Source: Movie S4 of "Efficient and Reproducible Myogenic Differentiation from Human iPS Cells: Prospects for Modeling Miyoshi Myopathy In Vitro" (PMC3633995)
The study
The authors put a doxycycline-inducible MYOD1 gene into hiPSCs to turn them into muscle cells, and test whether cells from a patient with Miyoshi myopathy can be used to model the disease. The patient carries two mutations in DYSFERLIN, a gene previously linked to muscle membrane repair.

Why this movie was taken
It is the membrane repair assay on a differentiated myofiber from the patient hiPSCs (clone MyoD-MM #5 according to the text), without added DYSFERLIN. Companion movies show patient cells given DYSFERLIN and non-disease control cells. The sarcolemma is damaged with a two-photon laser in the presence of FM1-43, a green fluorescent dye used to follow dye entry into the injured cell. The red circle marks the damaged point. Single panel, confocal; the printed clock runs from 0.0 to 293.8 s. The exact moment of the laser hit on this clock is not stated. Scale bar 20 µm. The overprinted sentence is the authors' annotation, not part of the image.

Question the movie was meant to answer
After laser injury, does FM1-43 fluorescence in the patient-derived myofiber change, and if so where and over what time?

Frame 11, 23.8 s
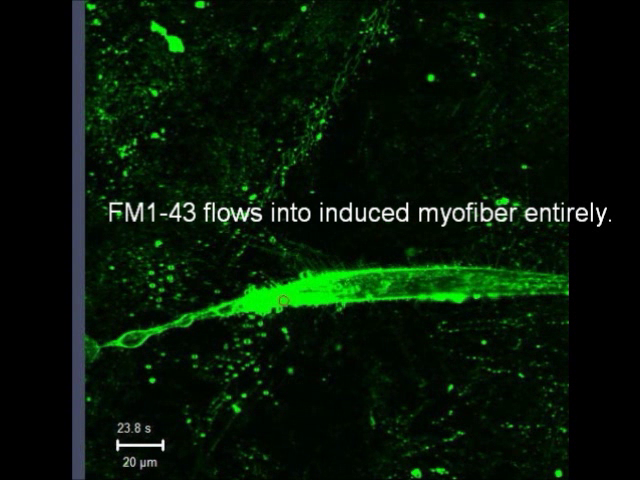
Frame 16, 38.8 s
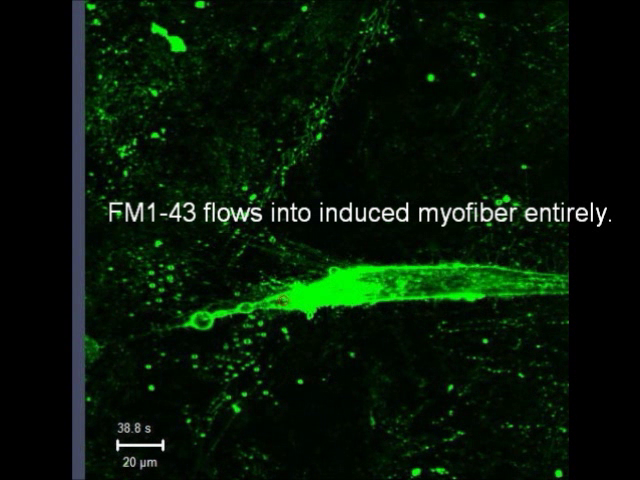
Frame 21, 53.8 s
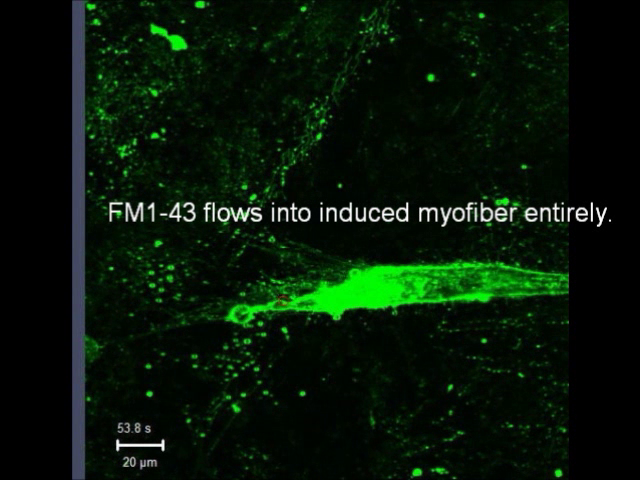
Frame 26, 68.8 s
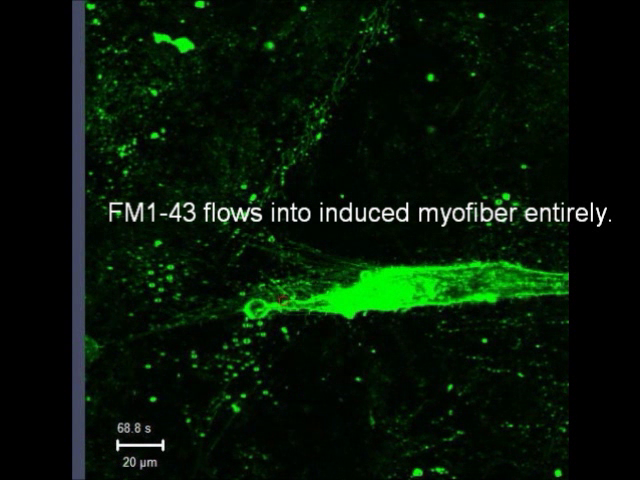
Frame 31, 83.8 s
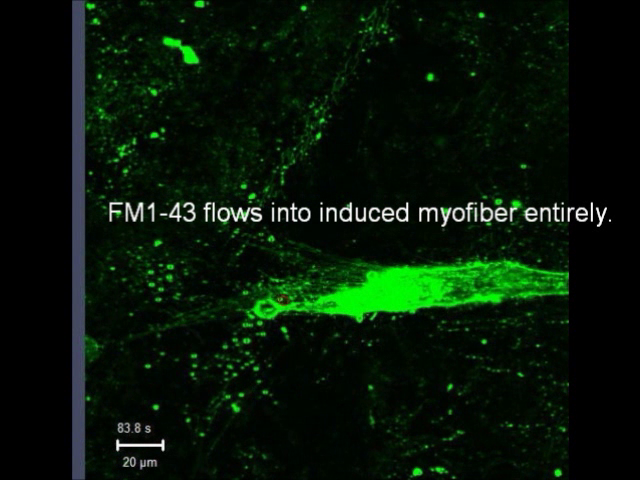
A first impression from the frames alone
Recoil after tail release decays by about half every 15 s, like viscoelastic relaxation after a delayed adhesion failure. Seen: the tail is still attached at 23.8 s, after dye has entered and the opposite shoulder has withdrawn. The bead then moves about 30, 17, 7, 4, 2 and 1 µm in successive 15 s intervals, and structures farther along move less. Inference: such a regular decay fits release of stored tension against viscous drag and remaining tethers, after a loading phase of about 15 s or more. It does not require contraction to be active throughout. The notes favour calcium-driven contraction; the time course suggests separating loading (possibly calcium and myosin) from passive recoil. The recoil also moves and compacts the wound, so it confounds a fixed-region repair measurement.

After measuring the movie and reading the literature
Injured muscle fiber springs back after tail detaches
In the one patient-derived muscle fiber filmed, a laser wound was followed by loss of grip at one end and shortening of the measured stretch by about a quarter; the free tip slowed by roughly half every 15 s, but deeper parts moved before the tip let go and did not slow that way at first, so simple springing back is not proven.

What would settle the cause (faster imaging, a calcium signal, blocked myosin, a mechanical cut) is missing, and the count is one fiber in one movie.

The first reader saw the tail of a laser-injured, dysferlin-deficient myofiber let go and snap back, slowing by about half every 15 s, and read this as passive relaxation of stored tension.

The tip measurement holds. The movie has 21 real images, 15 s apart after the second, with about a pixel of drift. The tail bead moved 29.8, 16.8, 6.7, 4.4, 1.7 and 1.0 µm in successive intervals, and movement falls with distance: 59 µm at the bead, 30 at the wound end, 11 deep in the body by 98.8 s.

The extension to the whole fiber fails for the first step. None of 32 body tracks (0 of 33 with log intensity) halved between the first and second intervals after 23.8 s; the median ratio was about 1.1. Later steps do fall by about 0.6 each. All tracks had already moved before the tail released, as the shoulder withdrew. A 55 µm stretch of the body ended 26% shorter.

A single release with one time constant for all points fits badly. A later onset deeper in fits best, but one release with slower relaxation deeper in fits within tracking error, so inward spreading of strain is an inference.

I favour a tensed fiber losing adhesions in at least two steps and recoiling against drag, about 60%. Continuing calcium-driven contraction remains a serious rival, about 30%. The proposed loading phase is not shown, because the shoulder's release falls in the same window.

Neither other fiber shows detachment or whole-fiber recoil. The control is nearly still (median 0.0 µm, 113 patches). The rescued fiber is mostly still (median 0.95 µm, 130 patches), but 13 patches near its wounded end moved 5-15 µm. One fiber each says nothing about genotype.

The warning about fixed regions is supported in this movie: at four of four radii the signal at the red circle drops after 23.8 s as the wound leaves it, while a box following the wound end stays bright. A fixed spot would underestimate dye entry here, which works against the authors' conclusion rather than for it. Their mean curve rises smoothly, so how their region was placed is unknown.

The passages read in the source paper report dye entry only, and Figure 6e stops before the tail releases. Lengthwise retraction of permeabilised myotubes, sigmoid or exponential recoil of de-adhering cells and exponential recoil of cut stress fibers are in print. This is a new example of a known kind.

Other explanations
1. Continuing calcium-driven (hyper)contraction as main driver, about 30%. For: motion starts about when dye enters, body speed does not fall at first, 26% shortening of a stretch far from the wound, known hypercontraction and lengthwise retraction of permeabilised myotubes (PMC10499977); S5 also draws material toward the wound without visible detachment. Against: motion decays and stops while dye keeps rising, though a contraction can also saturate. No readout.

2. Successive detachments setting the time course. Partly seen (shoulder, then tail). In published models and data de-adhesion is sigmoid, and exponential when bonds break fast (PMC4157833). Not separable from viscosity here.

3. Swelling, rounding or tail pearling. Pearling precedes release and may weaken the tail; unlikely alone to move the deep body 10-20 µm. About 5%.

4. Artefact: drift, focus, moving dye front, about 5% for the body steps and less for the recoil itself. Background moves about 1 px; log-intensity templates give the same result. Some first-step tracks (x=464-524) differ by 1-3 µm between template types, so individual deep first steps are uncertain; focus cannot be excluded for width.

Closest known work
Nearest: PMC10499977 (passages read). Toxin-permeabilised C2C12 myotubes hypercontract from one point and then retract along the long axis. Same: membrane-damaged myotube, lengthwise retraction. Left as new: laser wound, human dysferlin-deficient fiber, displacement by distance and time, order of shoulder and tail release.

PMC4157833 (passages read): trypsin de-adhesion of fibroblasts; sigmoid to single-exponential recoil of a prestressed viscoelastic cell, constants about 8-80 s. Differs: cell type, enzymatic release.

PMC4559901 (passages read): laser-cut stress fibers, Kelvin-Voigt exponential, with the caution that motors and pinning affect it. Differs: single stress fibers.

PMC6529501 (passages read): two de-adhesion time constants, one for adhesion plus traction, one for traction.

PMC3274833 (passages read): laser FM1-43 assay in dysferlin-deficient human myotubes; dye entry, no recoil in the passages read.

PMC7565960 (searched within for contract, retract, shrink, detach): no such report found.

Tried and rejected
Shared release time and shared tau for all six points: rejected (rms 2.04 px, AICc 115.6 against 12.9-47.3 for looser models). The looser models are ranked but not cleanly separated, since the better ones fit to within 1 px.

Drift as cause: rejected. First tracking pass limited at x=486 px clipped the right-hand tracks; redone to the true edge at about 568. x=530 and 545 tracks used only early or not at all.

My first S5/S6 patches and the S5/S6 circle series in a check were partly misplaced; withdrawn and replaced by a check. This changed the S5 statement: it is not still, its wounded end shifts locally by up to 15 µm. At the correct circle the fixed-spot signal in S5 (r=6) rises to 58 and settles at 41-50, and in S6 it dips slightly and then rises late to 75, so a dip and recovery at a fixed spot is much larger in S4 but not wholly unique to it.

Ten literature searches; no paper found that measures recoil kinetics of laser-injured myotubes.

